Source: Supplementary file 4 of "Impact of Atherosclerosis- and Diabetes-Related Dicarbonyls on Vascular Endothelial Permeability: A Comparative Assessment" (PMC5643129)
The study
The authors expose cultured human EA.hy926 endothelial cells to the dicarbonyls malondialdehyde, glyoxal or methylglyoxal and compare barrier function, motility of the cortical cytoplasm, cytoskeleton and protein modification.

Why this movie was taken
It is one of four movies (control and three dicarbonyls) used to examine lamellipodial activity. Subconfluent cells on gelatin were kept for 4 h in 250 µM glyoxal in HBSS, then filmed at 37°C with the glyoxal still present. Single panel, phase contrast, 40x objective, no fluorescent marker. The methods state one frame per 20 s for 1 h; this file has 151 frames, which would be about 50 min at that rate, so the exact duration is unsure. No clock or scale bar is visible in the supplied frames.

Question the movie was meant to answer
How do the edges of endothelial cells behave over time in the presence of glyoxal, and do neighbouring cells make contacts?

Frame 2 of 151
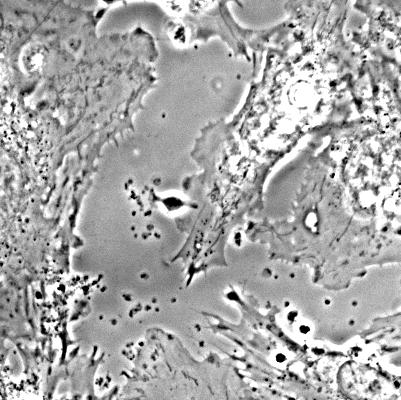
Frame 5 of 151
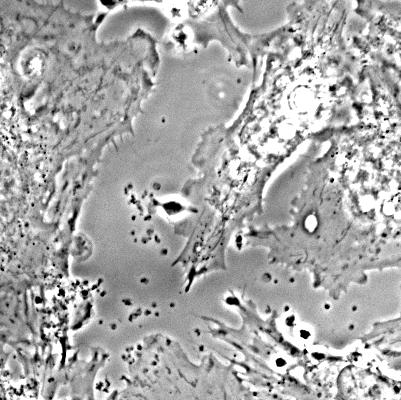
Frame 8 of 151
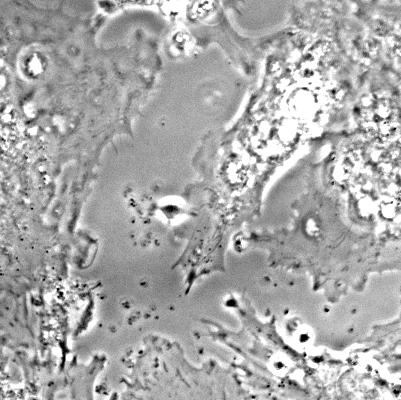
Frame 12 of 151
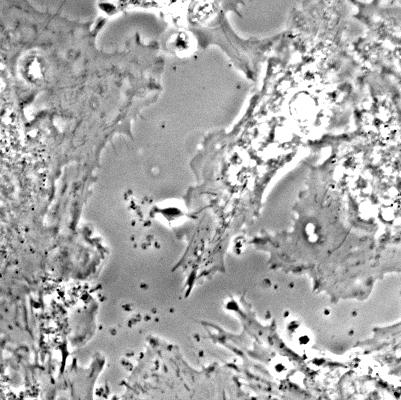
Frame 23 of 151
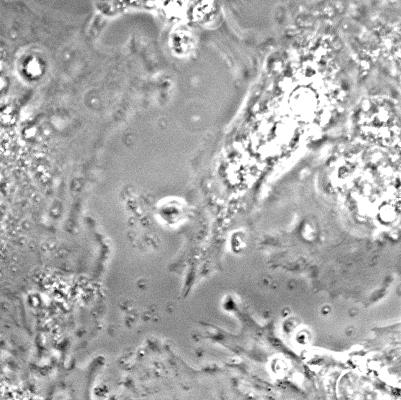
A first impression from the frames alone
Protrusion climbs one margin as a lateral wave, with a dense fold marking only the moving stretch. Seen: the advancing stretch begins low (frames 5-31), lies beside the small debris cluster by about 61-74, faces the middle of the central cell by 86-99, and reaches the upper margin by 106-116. A dense fold sits at or just behind the edge where it moves and mostly fades where it stops, leaving a flat or toothed margin. Established: lateral protrusion waves occur in other spreading cells. Inference: sideways-spreading branched actin assembly with delayed inhibition could do this, and the fold may be lifted sheet or an actin-rich band. What stands out is the orderly one-way travel over most of the movie during glyoxal exposure.

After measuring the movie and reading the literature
Protrusion travels along one endothelial cell edge
In one margin of one glyoxal-treated endothelial cell, an advancing stretch of edge began as a small bud and moved about 26 µm sideways in about 33 minutes, with a dark fold along the moving part; travelling edge protrusions of this kind are already known in other cells.

Limits first: this is one event on one margin, in one of four movies. The tests that would show a cause (actin or Rac imaging, inhibition, many margins with and without glyoxal) cannot be run on these files.

The movement itself is real. The field drifts by about 20 pixels, so I fixed frames to debris on the substrate; three patches agreed. Tracking the margin through 151 frames and plotting velocity against height gives one dominant diagonal band. It begins as a small round bud at frame 3, spreads up and down, and then climbs: steepest advance at frame 12 low on the margin, frame 50 beside the debris, frame 93 opposite the middle of the neighbour and frame 112 near the top. That is about 26 µm in 33 min, or 0.6-0.9 µm/min, using 20 s per frame and the bar of Fig 3. None of 60 shuffles gave as good a diagonal.

The fold goes with motion: darker where the edge advances than where it rests. In the upper half it peaks 80-120 s after velocity, without a null for that lag. In the lower half the lag is negative, in rows confused by debris.

Several measurements temper the picture. The climb stalls beside the debris near frames 78-84, and then a 10 µm stretch advances nearly together. Timing is not monotonic in the middle rows. Upper rows had brief earlier advances, so an unselected onset fit over the full height shows almost no trend (r -0.17). The upper rows also retracted before and after the wave. The edge moves mainly outward while filling a concave bay, so shape may help to set the order.

No glyoxal effect is shown. The methylglyoxal movie has a shorter travelling fold, about 8 µm in 8 min. The tracked control edge shows local bursts and a borderline diagonal trend. MDA edges look almost still. The paper finds glyoxal lamellipodial speed like control.

The paper prints five frames of this movie and measures swept area, but does not describe travel along the edge. Elsewhere such waves are established: PMC3914813, the nearest paper I opened, cites them in many spreading cells and models them by actin branching. Local endothelial lamellipodia are described in PMC4320108. This is therefore one clear new example of a known behaviour; its mechanism is inference. Actin imaging of debris-free margins of different curvature would separate self-propagation from filling of the bay.

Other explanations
1. Filling of a concave bay: geometry or edge tension sets the order. For: the final margin is nearly straight and a corner moves with the front. Against: the front also crosses the margin above the bay and normals stay outward. About 35%; may act together with the main reading, so figures need not sum to one.
2. Two or more separate bursts in chance order: about 15%. For: the break near frames 78-85 and the early upper advances. Against: 0 of 60 block shuffles reached the observed score.
3. A neighbour's lamella sliding under the cell at the start, beside the granular cell: about 10%. The sheet looks continuous and old adhesion streaks stay in place, but phase contrast cannot exclude it.
4. Glyoxal-specific behaviour: about 5%; untested.
5. Stage drift or focus artefact: below 2%; edge measured against fixed debris.

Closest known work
Nearest opened: PMC3914813, Formation of Transient Lamellipodia (passages). It states that protrusions travelling along the cell perimeter have been observed, cites lateral waves around the circumference of many spreading cells (Doebereiner 2006) and lateral V-state bulges (Machacek and Danuser), and models them by excitable autocatalytic branching. Same: lateral travel of protrusion. Left as new: only this example, in an EA.hy926 endothelial cell with glyoxal, with the fold followed. Doebereiner 2006 was not found or read.
PMC4320108 (passages): local lamellipodia around endothelial perimeters, point kymographs; travel along the edge not described in the passages read.
PMC7380942 (passages): RhoA/Rac1 waves from cell front to rear, not one lobe along a margin.
PMC3278835 (passages): edge dynamics and motility; nothing on edge waves in the passages.
PMC6413885 (opening of abstract only, a check, not opened): propagating cortical waves organise protrusions.
PMC3542403: not in the open collection, not read.

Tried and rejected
Half-displacement time (rho -0.45): spoiled by early retraction of upper rows. Unselected onset fit over y 75-235 (r -0.17): went against the reading; the selected upper fit is therefore weaker evidence than the velocity band and null. Fold lag in lower rows: negative, not used because of debris and the granular cell. Central-cell margin in this movie: contour leaked, its scores discarded. Control frame 17 came out blank after registration, so tracking began at frame 25; its contour also cut inside the cell below y about 180. MDA edges only viewed. Methylglyoxal fold not tested against a null. Tenth permitted search already used when one more was tried.

